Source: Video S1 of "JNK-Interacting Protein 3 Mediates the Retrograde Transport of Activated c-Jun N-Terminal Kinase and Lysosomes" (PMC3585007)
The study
The authors image fluorescently tagged cargos in single axons of the posterior lateral line (pLL) nerve, long superficial sensory axons of the trunk, in intact living zebrafish embryos and larvae, and ask what Jip3 does in axonal transport.

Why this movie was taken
It is the first use of their live imaging method, looking at Jip3 itself. Zygotes were injected with DNA encoding Jip3-mCherry under a neuronal (5kbneurod) promoter, so only one or a few pLL neurons express it. A proximal segment of a pLL axon is filmed by confocal microscopy at 2 dpf; the caption names no mutation. Single panel, greyscale: white is Jip3-mCherry. Head is left, dorsal up; left to right is anterograde (away from the cell body), right to left is retrograde. Pink and yellow arrows were added by the authors to point out individual particles. The printed clock is in seconds, 0 to about 57 s. Scale bar 10 µm.

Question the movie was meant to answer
How does Jip3-mCherry signal behave in the axon over time, and does any of it move, in which direction and how fast?

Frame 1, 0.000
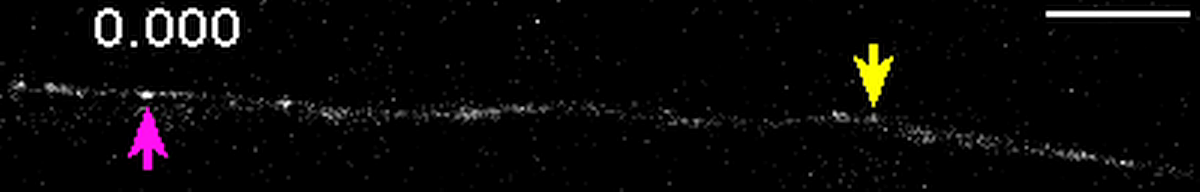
A sensory axon of the posterior lateral line, one of the few carrying the Jip3-mCherry DNA, has spread the tagged scaffold along its length, and about 84 µm of the proximal part is in view. A dimmer strand runs beside it for the first 20 µm or so, perhaps a second, weakly expressing axon. Axons make little of their own protein, so they depend on motors: microtubules in axons generally point their plus ends toward the terminal, kinesin-1 walks outward to supply the terminal, and dynein walks back to return signals and worn organelles to the cell body. In other work, JIP3 binds both kinesin-1 and dynein's light intermediate chain [PMC9799976], so it could link cargo to motors going either way.

At this moment, Jip3 is unevenly distributed: a faint, grainy signal runs along the axon, with denser spots on it. The grain is near the detection limit, so it cannot cleanly separate soluble Jip3 from small carriers. The compact bright spot at the proximal arrow probably holds many Jip3 molecules on one vesicle or cluster; the candidate at the distal arrow, some 50 µm farther from the cell body, barely exceeds its surroundings. One frame cannot show direction. The test is whether these spots travel steadily at motor speeds, around a micrometre per second, or merely jitter in place.

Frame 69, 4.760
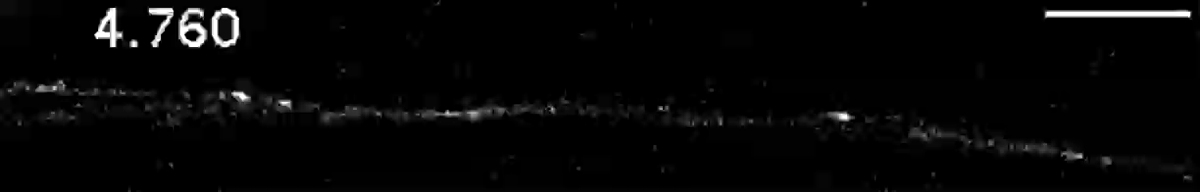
Both arrowed Jip3 carriers are moving, in opposite directions. The bright proximal spot travels about 6.5 µm toward the terminal without a break in its track, averaging roughly 1.4 µm/s; it slows from about 3.6 to 4.3 s, then runs on at close to 2 µm/s. A stationary Jip3 spot 3 µm ahead stays put, so the axon itself has not slid. Diffusion would not carry a compact cluster this far in one direction, whereas kinesin-1 is a good candidate, with the slowing perhaps a brief detachment or obstacle.

The distal carrier moves toward the cell body, about 2.4 µm in the first 4 s at roughly 0.7 µm/s, and then halts. This fits a slow dynein run, slower than the outward one, perhaps because of drag, few engaged motors or opposing kinesin. It stops where a fainter Jip3 spot was already sitting, so the brightness gained there is the arrival of the carrier. The smoother fine grain is probably video compression, not loss of soluble Jip3.

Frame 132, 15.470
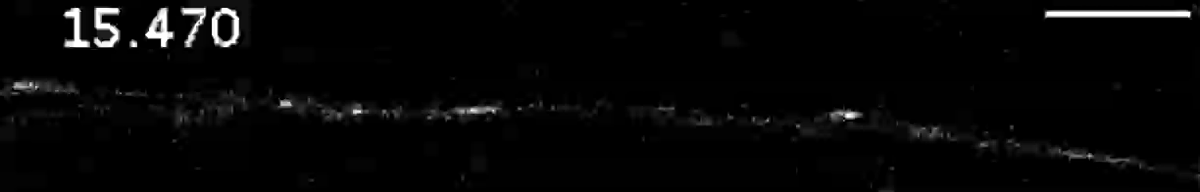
The outward Jip3 carrier keeps going, but as a series of runs and halts. It stops about 2.5 µm short of the stationary spot from roughly 5.3 to 8.2 s, then runs at 1.8 µm/s, passing that spot near 9.5 s and leaving it where it was. It stalls again from about 11.5 to 13.8 s beside another faint held Jip3 spot, and by now is creeping outward, some 8 µm beyond its earlier place. Held Jip3 is therefore not a complete roadblock, although the second stall may mean a microtubule end, crowding or brief docking.

The distal carrier has been parked for more than 11 s, shifting by no more than about 0.7 µm. Its cargo is probably anchored, or its dynein disengaged or balanced by kinesin. The long patch, about 13 µm beyond the stationary spot, also keeps its place. At the cell-body end, small dim Jip3 spots slip about 2 µm inward and join a held spot there, a modest retrograde movement.

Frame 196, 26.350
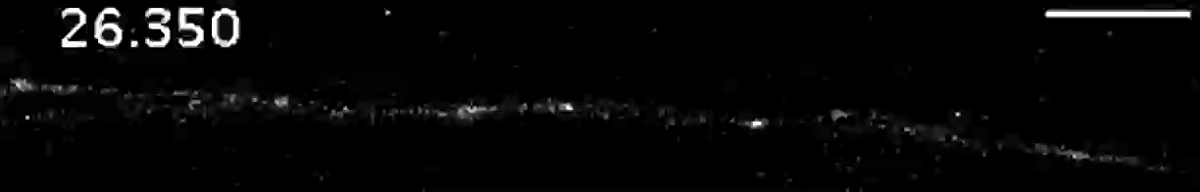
Jip3 is now moving both ways along the axon at motor-like speeds, on the same two carriers as at the start. The parked distal carrier left for the cell body at about 17 s, ran some 5 µm at 1.2 µm/s, halted from about 22 to 25.6 s, and has just set off again at near 2 µm/s. Leaving after some 13 s of parking suggests that dynein became engaged or a tether let go; neither is labelled. The faint spot left behind was there before the carrier arrived, so it is a separate held pool.

The outward carrier reached the proximal edge of the long patch at about 18.7 s and stopped for nearly 3 s. It then moved through the patch and came out beyond it, now running at roughly 2.4 µm/s, its fastest so far. The patch brightens while the carrier is inside and returns to near its former level afterwards, so most of the carrier's Jip3 passed through rather than being delivered. The patch stays put, so axon drift cannot explain opposite motions; kinesin-1 and dynein are the likely motors.

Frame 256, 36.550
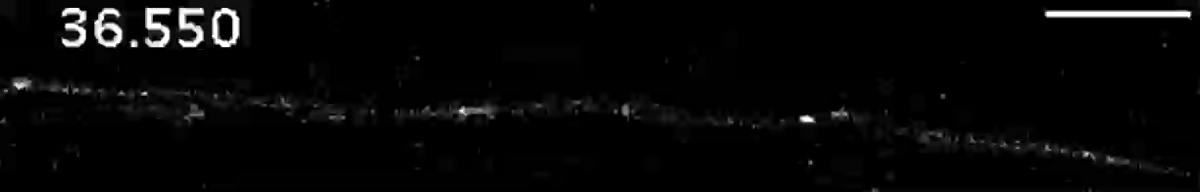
The two Jip3 carriers have met, stayed together briefly and separated, each continuing its own way. Both hesitate at about 30.5 s, some 1.5 µm apart. From about 31.3 to 32.6 s they form one bright spot that moves outward about 1.5 µm, then a dimmer spot parts from it and runs toward the cell body. The inward carrier seems to have been turned outward by about 1 µm during the contact, perhaps tugged along or with its own kinesin engaged. Exchange of Jip3 between them cannot be excluded, since their signals overlapped.

Now the bright outward carrier is in the distal half, advancing about 1 µm in the last 0.7 s after a short hesitation. The dimmer inward carrier, some 12 µm nearer the cell body, moves at about 1.5 µm/s. It had already lost roughly a third of its Jip3 signal near 28 s, before the meeting, when a faint spot appeared just behind it. It may have shed material there, although focus could contribute. The long patch and the faint held spot ahead of the outward carrier stay put.

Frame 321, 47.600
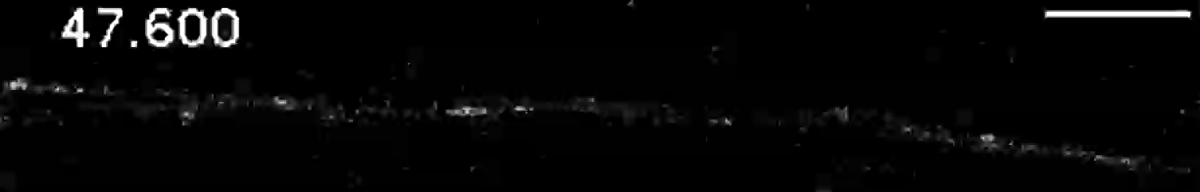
Jip3 is still being carried both ways along this axon. The inward carrier first ran on to about 41 µm into the field from the cell-body side, stopped there for roughly 6 s, and from about 45 s has run again at close to 1.8 µm/s, so that it now approaches the distal edge of the long patch. The halt and restart without a change of direction fit dynein that disengages and re-engages, or cargo that is briefly held.

The outward carrier passed the faint distal held spot near 38 s without stopping long, stalled at about 42 to 44 s where another weak Jip3 spot sits, and is again moving at about 1.5 µm/s. It now lies some 12.5 µm beyond its place of eleven seconds ago, dimmer and grainier than before. Ahead of it, a faint third particle came inward from the distal side, about 6 µm between 38 and 42 s and then more slowly, until the two met at about 47 s. This adds a second retrograde carrier, though its signal is close to the grain. The faint spot that appeared behind the inward carrier earlier has stayed held.

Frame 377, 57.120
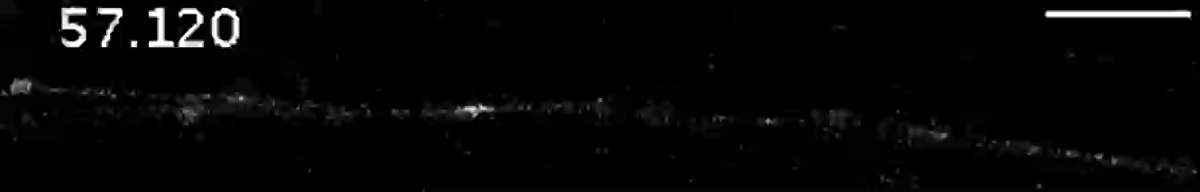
Jip3 transport continues to the end, and one carrier now reverses. The inward carrier stopped just beyond the long patch from about 48.3 to 49.9 s, turned and ran outward some 3 µm at about 2.2 µm/s, turned again at 51.3 s, and ran back at 1.7 µm/s into the patch. It has lain there for the last 2 s, and the patch is about 40% brighter. Each turn takes well under a second and involves one visible particle, so both kinesin and dynein were probably available on the same cargo; in a reconstituted system, vesicles carrying both motors reverse without regulators [PMC10662051].

The proximal spot that had been held near 20 µm all along let go at about 47.5 s. It moved roughly 2.5 to 3 µm toward the cell body at 0.8 µm/s, paused, stepped 1.5 µm outward near 54 s, and is drifting inward again. The emptied site and the continuous track show that held Jip3 can be mobilised. The outward carrier ran on at 1.2 to 1.7 µm/s and has just left the field at the distal edge. The spot nearest the cell body and the faint distal one remain held.

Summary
This sensory axon carries Jip3 both ways on a few compact carriers that run, halt and sometimes reverse, past Jip3 that is held in place. Plus-end-out microtubules let kinesin-1 run outward and dynein inward, and other work shows JIP3 binding both and forming an active motor complex with dynein and dynactin [PMC9799976].

One bright carrier, marked by the proximal arrow, crosses about 72 µm toward the terminal in 57 s, with runs mostly of 1 to 2.2 µm/s and halts of about 2 to 3 s. The carrier at the distal arrow moves toward the cell body in the first 4 s, parks until 17 s, then runs and halts repeatedly, covering about 28 µm. The two meet at about 31 s, move outward together for just over a second and separate. The inward carrier reverses twice between 50 and 51.5 s and ends in the long patch. At about 47.5 s a spot held near 20 µm lets go and moves inward. A faint further particle comes inward from about 38 s.

The long patch and several spots stay put throughout, so the axon is not sliding. Held Jip3 may be on anchored or paused cargo, or in clusters without engaged motors.

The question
The movie answers it directly. Jip3-mCherry moves in both directions. The outward carrier averages about 1.3 µm/s including halts; the inward one averages about 0.5 µm/s including halts and reversals, with runs of 0.7 to 1.9 µm/s. The first 4 s, 17 to 27 s and 45 to 55 s show this best. A held pool coexists with the moving one, and the late release of a held spot shows that Jip3 can pass from one to the other.

The movie does not show which motor or cargo is involved, or whether Jip3 is needed for transport, and a few particles cannot give the share moving each way. Soluble Jip3 cannot be separated from the faint grain. A dimmer strand beside the proximal axon may be a second cell. In another film of this study Jip3 rides lysosomes moving inward, and elsewhere it was seen with the receptor Ret51 in inward but not outward particles of these axons [PMC6718271]; both are candidate inward cargos.

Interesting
1. Opposite carriers meet at about 31 s, move outward together by about 1.5 µm and part. The inward one also dims by about a third near 28 s, just before, as a faint spot appears behind it and stays held. Collision, brief tethering or shedding of Jip3 could each explain part of this. The meeting is well supported; shedding has low confidence. Two-colour labelling of Jip3 and lysosomes would show whether membrane or only scaffold is exchanged.

2. The inward carrier reverses twice within about two seconds near the long patch, at 1.7 to 2.2 µm/s each way. This is well supported and suggests that both motors sit on one cargo, with Jip3 possibly at the switch. Partial inhibition of dynein or kinesin-1, scored by reversals per run, would test it.

3. Several halts fall on held Jip3: the outward carrier stops near 23, 31 and 64 µm, and the inward one at its first parking site and at the patch. Other halts have no held spot, and the outward carrier passes two held spots without a long stop. Microtubule ends, crowding or stationary organelles could mark such places. Confidence is moderate from so few halts; imaging microtubule ends, mitochondria and lysosomes with Jip3 would identify them.

4. A spot held for about 47 s then moves inward. The departure is clear; the trigger is not. Photoconverting held Jip3 and filming for minutes would measure dwell times and whether release depends on dynein.

